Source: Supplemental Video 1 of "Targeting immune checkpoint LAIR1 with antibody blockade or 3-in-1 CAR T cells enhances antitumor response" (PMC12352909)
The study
The authors ask what LAIR1, an inhibitory collagen-binding receptor found on M2-like macrophages, does in tumours, using glioblastoma and other models, blocking antibodies and engineered T cells.

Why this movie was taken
It is one of four live recordings of a 3D co-culture of human cells. M2-like macrophages are green, T cells red, and CD70-expressing U87 glioblastoma cells, grown as a tumour sphere, blue-white. Macrophages and T cells come from the same donor's blood; the cell ratio is 5:1:2.5 (macrophage:T cell:tumour cell). In this movie the T cells are 8R-70CAR T cells, which target CD70 and carry an IL-8 receptor. Cultures received control IgG or anti-LAIR1 antibody daily (5 µg/ml); Videos 1 and 2 are this pair, and this one is probably the IgG control, but that is not certain. Single panel; printed clock 0 to 107 h, 108 frames, so about one per hour. Scale bar 100 µm.

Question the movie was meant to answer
How do the CAR T cells move and interact with the macrophages and the tumour cells over time, and what happens to the tumour under this antibody condition?

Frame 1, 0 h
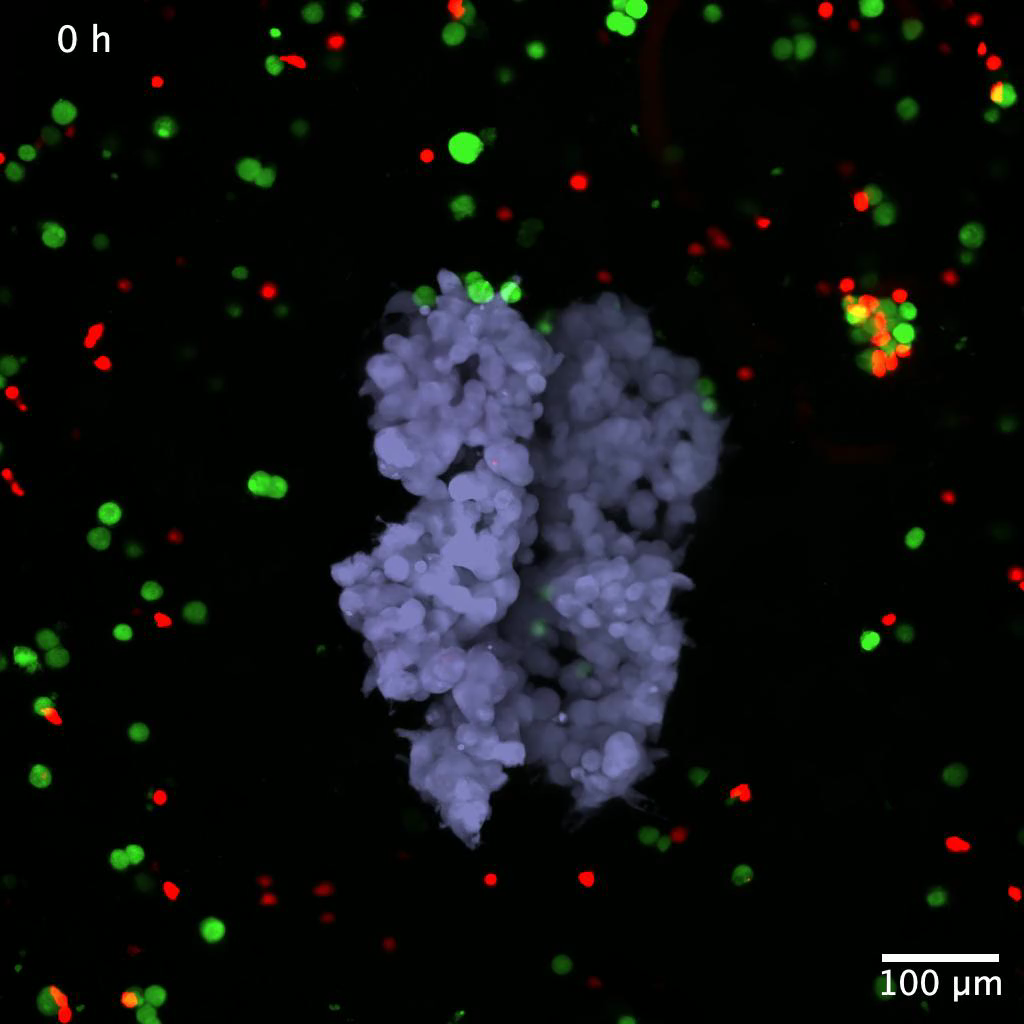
The culture sets up a contest between CAR T cells that should kill a glioblastoma sphere and M2-like macrophages that may restrain them. The T cells recognise CD70 on the U87 cells; binding normally triggers an immune synapse, release of perforin and granzyme, and T-cell proliferation. Their added IL-8 receptor should help them follow IL-8, which U87 cells and macrophages are known to make. M2-like macrophages can suppress T cells through cytokines, metabolic effects and matrix, and LAIR1 is a collagen-sensing inhibitory receptor on them. The experiment asks whether the T cells reach and destroy the tumour in this setting, probably with LAIR1 left unblocked.

At the start, the tumour is largely intact and uninfiltrated. Its rounded cells hold together in a lobed, loosely packed mass roughly 0.5 mm long, with short protrusions at the edges. A few macrophages already touch its surface or sit in the central cleft, but almost all T cells remain dispersed outside. Some T cells are elongated, suggesting motility, though one frame cannot show it. Macrophages are mostly round and scattered, as expected soon after seeding. One compact cluster away from the tumour already mixes both immune types, so T cells and macrophages can adhere without tumour contact; whether this is signalling or simple clumping is unclear.

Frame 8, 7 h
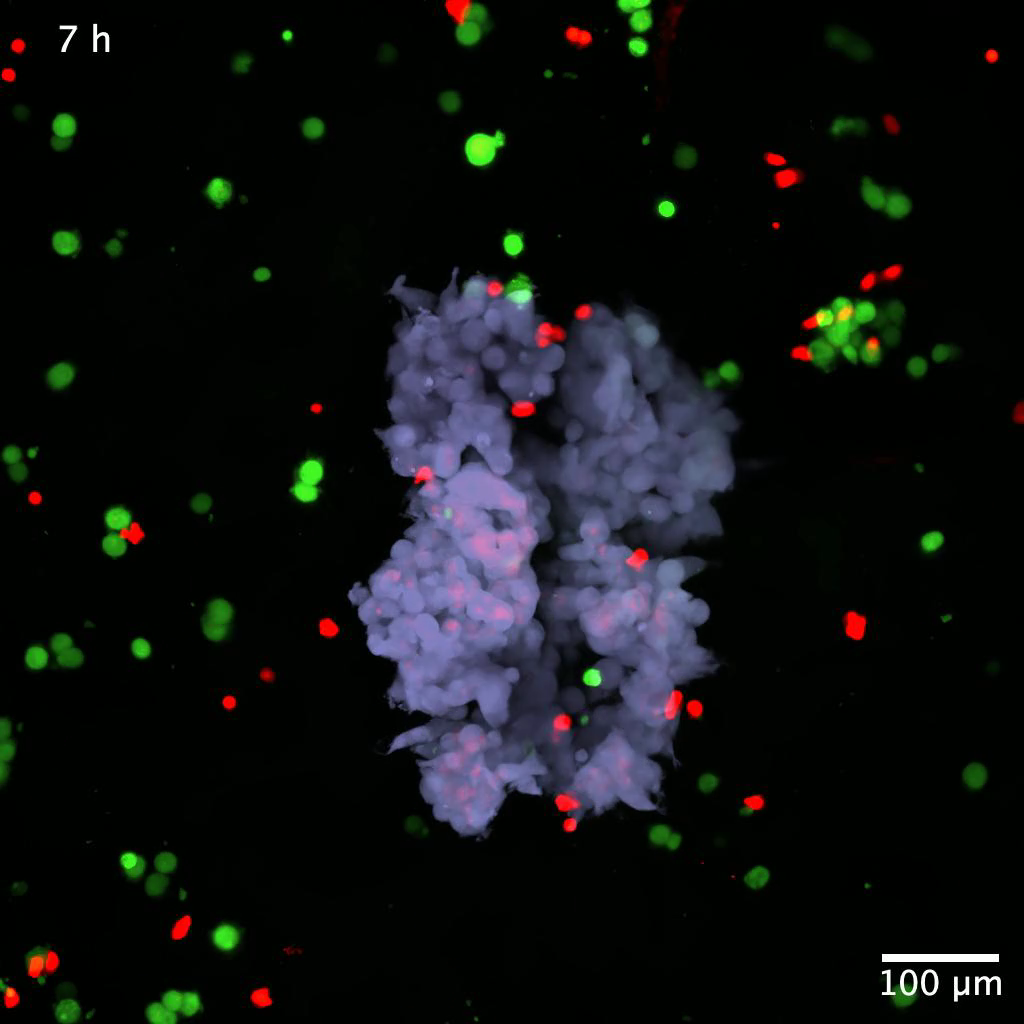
The CAR T cells have begun homing to the tumour and engaging it, while most macrophages stay behind. T cells change position between hourly frames, confirming the motility their shapes suggested. The first clear contact comes at about 2 h on one lobe, and a T cell or small group remains near that spot through 7 h. This fits arrest on CD70 and synapse formation, though successive visitors would look similar. By 7 h T cells line the edges and cleft, and diffuse T-cell signal lies within several lobes, probably from cells deeper in the loose mass. IL-8 could guide them, but random search followed by trapping on CD70 would also produce this accumulation.

The mixed cluster loses many of its T cells within hours while its macrophages stay together, so much of that adhesion was reversible. Macrophages remain mostly round, with a few at the tumour. The tumour shifts and loosens slightly at its edges but shows no clear loss of mass, so any killing is still limited.

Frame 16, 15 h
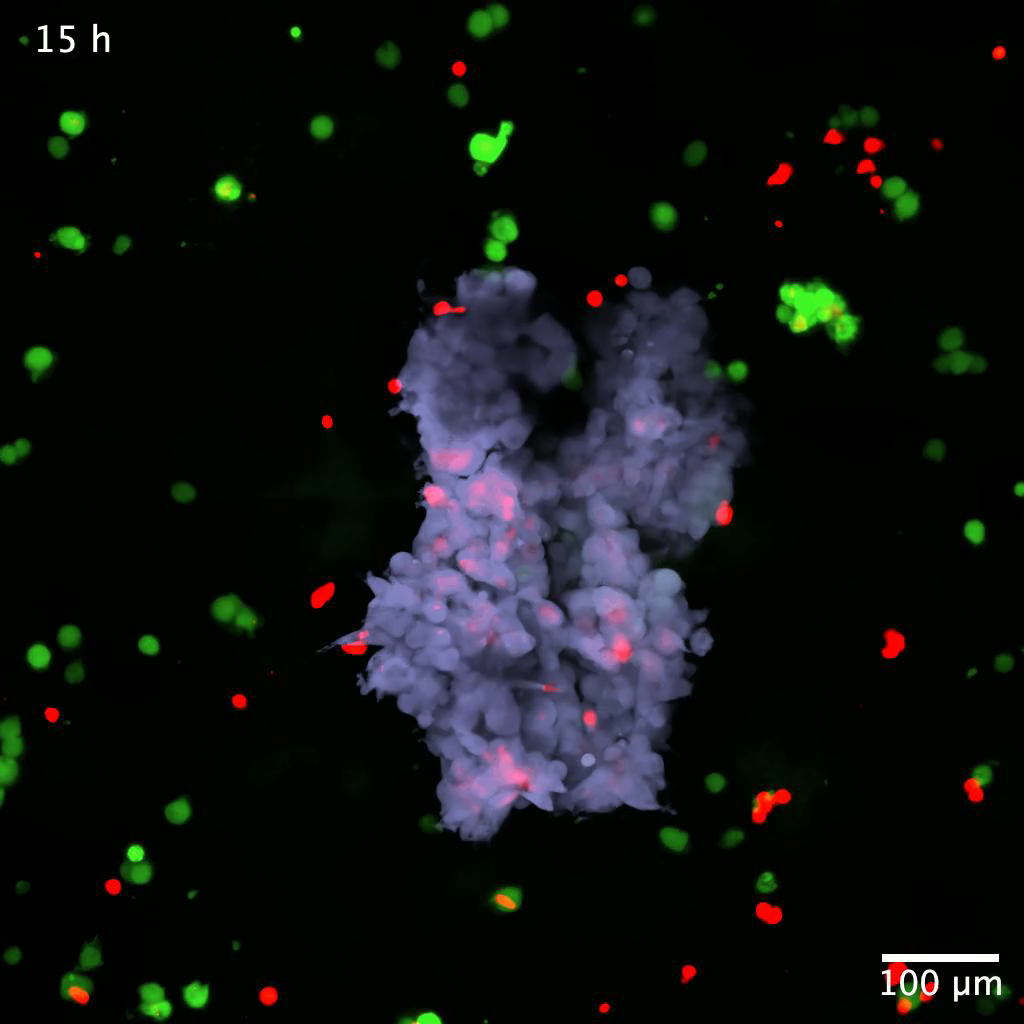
The CAR T cells keep probing the tumour without yet gathering on it in force, while the tumour remodels rather than collapses. Discrete T cells on the tumour make up about the same share of all visible T-cell signal as at 7 h, roughly 30%. Diffuse T-cell signal within the lobes does fluctuate from hour to hour and is stronger and more widespread by 14–15 h, which suggests some cells are moving into the mass, but out-of-focus signal is hard to count, so firm retention on CD70 is not shown. Proliferation could contribute, though no division can be followed.

Between about 8 and 14 h a few tumour cells round up at the cleft, some with a blebbed outline, and small round bodies appear beside them. This fits scattered T-cell killing, but without a death marker, mitotic rounding or spontaneous death remains possible. Meanwhile the lower cleft largely closes by 14–15 h as neighbouring lobes meet, probably through tumour-cell adhesion and contraction, so a narrower outline need not mean lost cells.

Most macrophages remain outside. Their separate cluster tightens, and a few macrophages overlap T-cell signal; contact, stacking in depth and engulfment cannot be distinguished.

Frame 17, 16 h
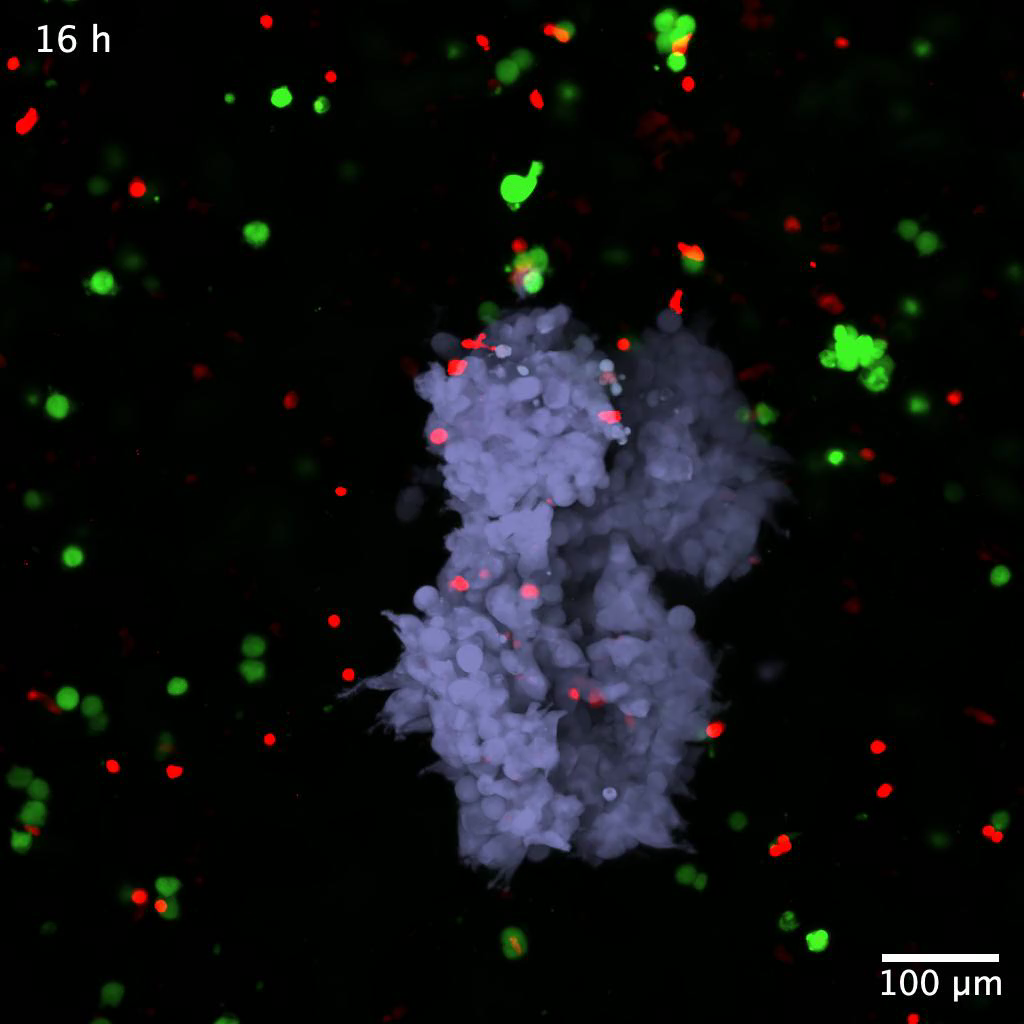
The tumour probably changed much less in this hour than it appears to. The whole culture shifts together by about 40 µm, many loose cells are redistributed, and different tumour-cell layers come into focus. The three companion recordings jump at the same hour, so imaging was probably interrupted for handling, perhaps a daily antibody dose, and restarted at a new depth. The filled-in upper lobe is therefore not convincing growth, and the loss of most diffuse T-cell signal from the lobes does not show that T cells left or died.

Discrete CAR T cells still touch the tumour. Several sit on the upper lobe, one elongated or branched, beside small, round tumour-labelled bodies along its inner edge. These could be fragments from local killing, or shed debris newly in focus. The tumour remains cohesive.

Above that lobe, a macrophage pair now overlaps T-cell signal. Contact could permit suppression, but a chance meeting or overlap in depth is equally possible.

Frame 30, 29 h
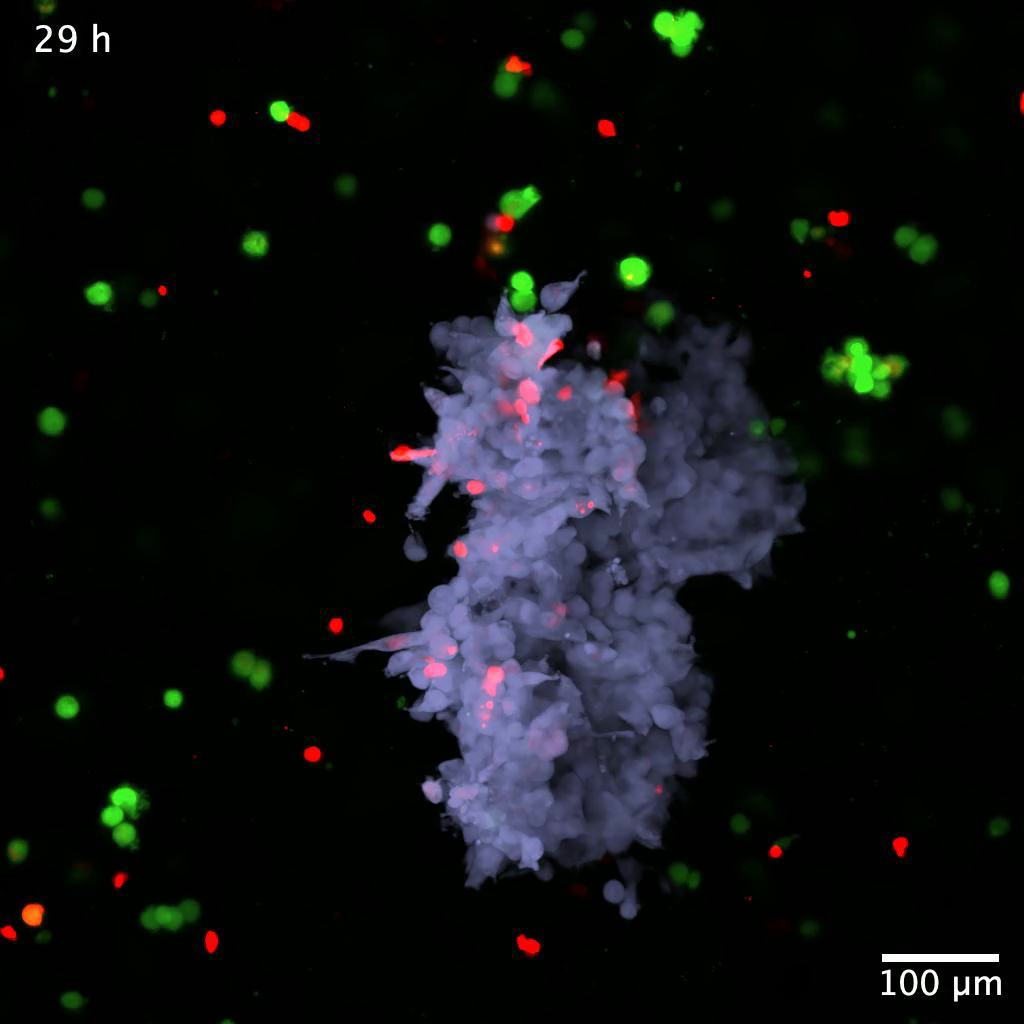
The CAR T cells are now concentrating on the tumour, especially its upper lobe, while the pool of free T cells around it thins. The build-up is gradual: scattered contacts through 20–22 h become groups across that lobe by 25–27 h, and many T cells remain at 29 h. This fits CD70-dependent retention, now better supported than at 16 h, with IL-8 possibly helping recruitment. Early proliferation could contribute, but no division can be followed.

The tumour answers mainly by changing shape. Cells at the edge of the crowded lobe become spindly and some seem to pull loose, while a long process extends from the lower lobe. Glioblastoma cells often migrate this way, so this need not be injury. Blebbed cells near the cleft at 22 h and later debris suggest local killing, but the mass persists.

Macrophages mostly stay put. The pair above the upper lobe loses its T-cell overlap by 25 h, so that association was transient; their separate cluster gains some overlap, so contacts continue away from the tumour.

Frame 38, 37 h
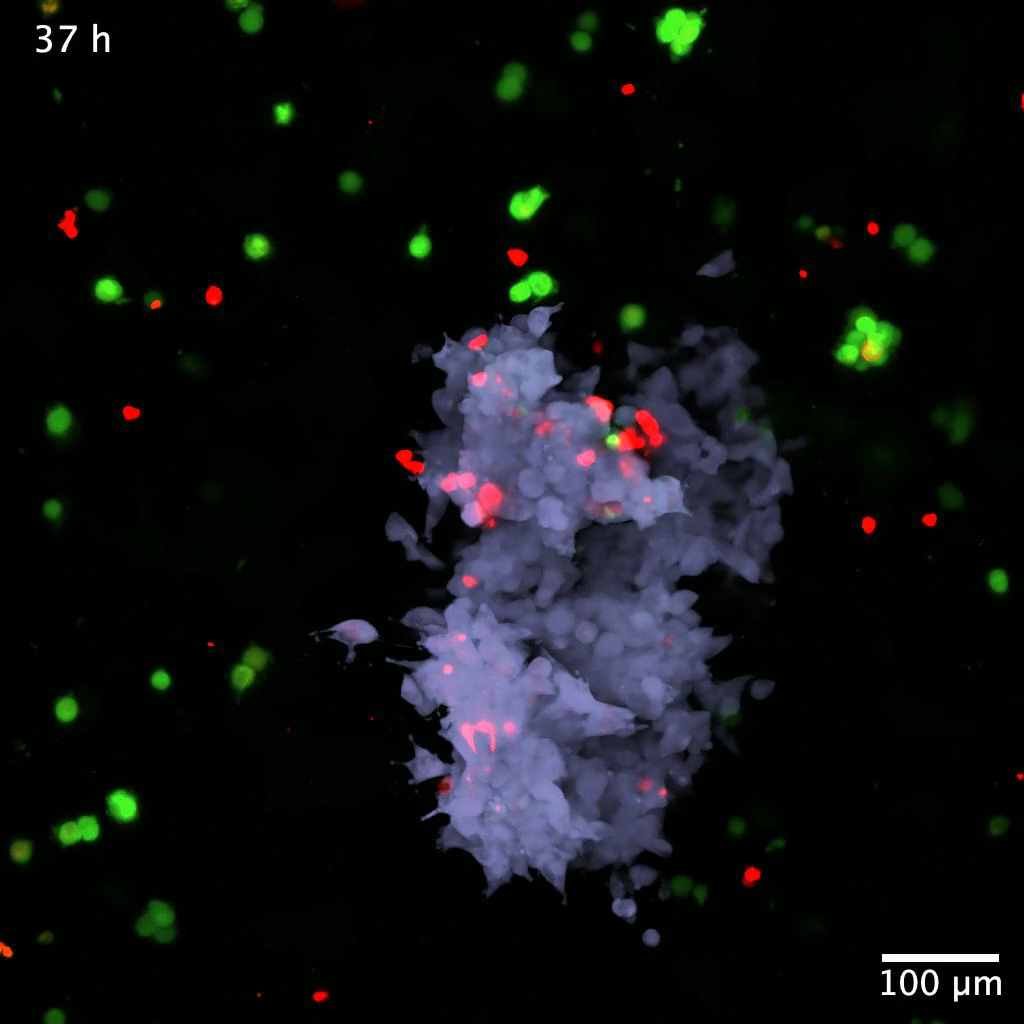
The CAR T cells are shifting from scattered contacts to tight groups on the tumour, which is starting to loosen. By 36–37 h several crowd the upper lobe's inner edge, and others bend between cells of the lower lobe. CD70 engagement and T-cell adhesion could produce this clustering; proliferation is possible, but no division can be followed.

Gaps open in the neighbouring rear lobe from about 33 h, and its edge cells become angular and separate. Killing could break these contacts, but invasion could too: the cell behind the long lower-lobe process leaves the mass by 36 h as an intact, branched cell, so that process was probably migratory. Most of the tumour persists.

A macrophage sits beside T cells at the inner edge from 33 h, and faint macrophage signal appears within the lobe, suggesting limited entry or debris. The pair above the upper lobe regains T-cell overlap at 32–36 h, then loses it, so these encounters recur but remain brief.

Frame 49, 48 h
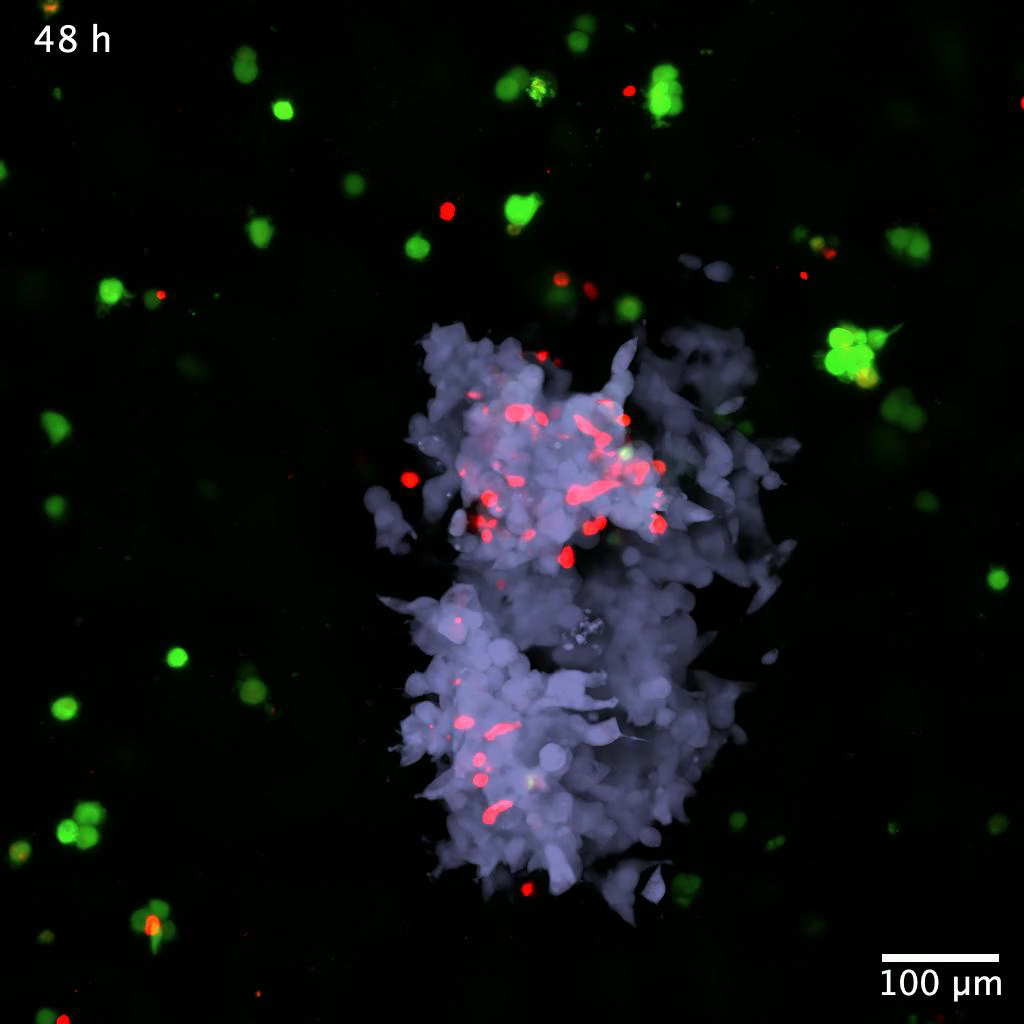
The CAR T cells have moved from grouping on the upper lobe to occupying it widely, and damage is becoming easier to argue for. They spread across the lobe by 41–44 h and persist. By 48 h several are stretched between tumour cells, suggesting crawling or close engagement. Retention on CD70 probably explains this; proliferation could add cells, but no division can be followed.

Many tumour cells in that lobe look rounder and more cobbled, as weakened adhesion or T-cell attack would produce. At 48 h fine tumour-labelled fragments appear near the centre, resembling apoptotic bodies, though no T cell is visibly attached. The rear lobe keeps opening into spindly, separated cells despite few visible T cells, so migration may contribute. The branched cell that had left seems to rejoin the lower lobe by 41 h, supporting motility over injury.

One macrophage stays among the T cells at the inner edge. Another, away from the tumour, turns granular after T cells cluster there at 39 h, possibly dying, but the cause is unclear.

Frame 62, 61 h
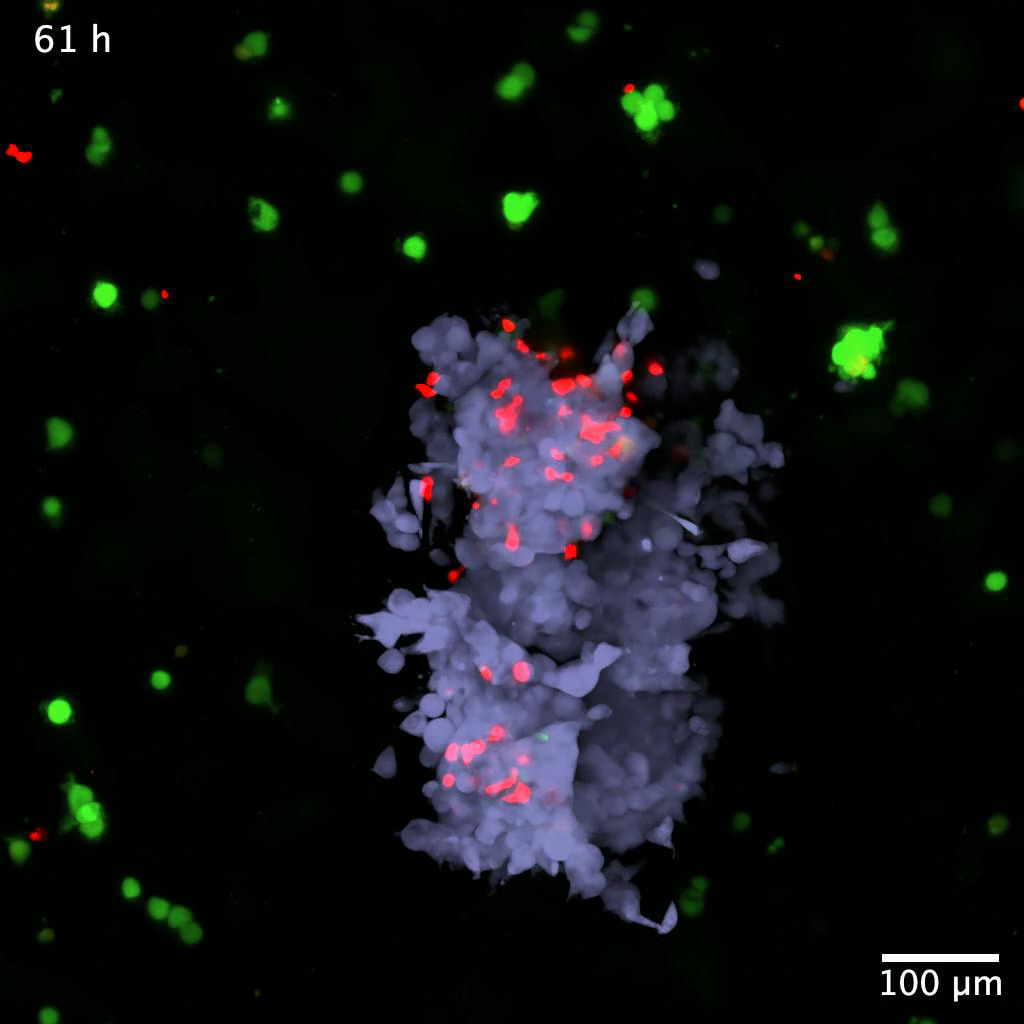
The CAR T cells are consolidating a second focus on the tumour while keeping their hold on the upper lobe, and few are left free. Those on the lower lobe gather into a compact group by 52 h, still present at 61 h; on the upper lobe they spread to its outer margins, especially from 59 h. About nine-tenths of the visible T-cell signal now lies on the tumour. CD70 retention fits this. Separate T-cell bodies there rise from about 20 to 30 while only some eight remain free, so proliferation, splitting of groups or arrival from outside the view may add to local recruitment; I cannot follow a division.

The tumour is fragmenting regionally without collapsing. The rear lobe breaks into islands and loose spindly cells by 57–61 h, yet few T cells sit there, so migration or loss of cohesion remains as plausible as killing. The heavily occupied upper lobe stays cohesive, so engagement has not meant rapid destruction. The straight-edged dimming in the lower rear may be an imaging seam, not cell loss. The central fragments are gone by 50 h, dispersed or cleared.

The macrophage at the upper lobe's inner edge persists, overlapping T-cell signal at 59–61 h. The granular macrophage is touched again by a T cell at 54 h and gone by 56 h, which favours death, though detachment is possible.

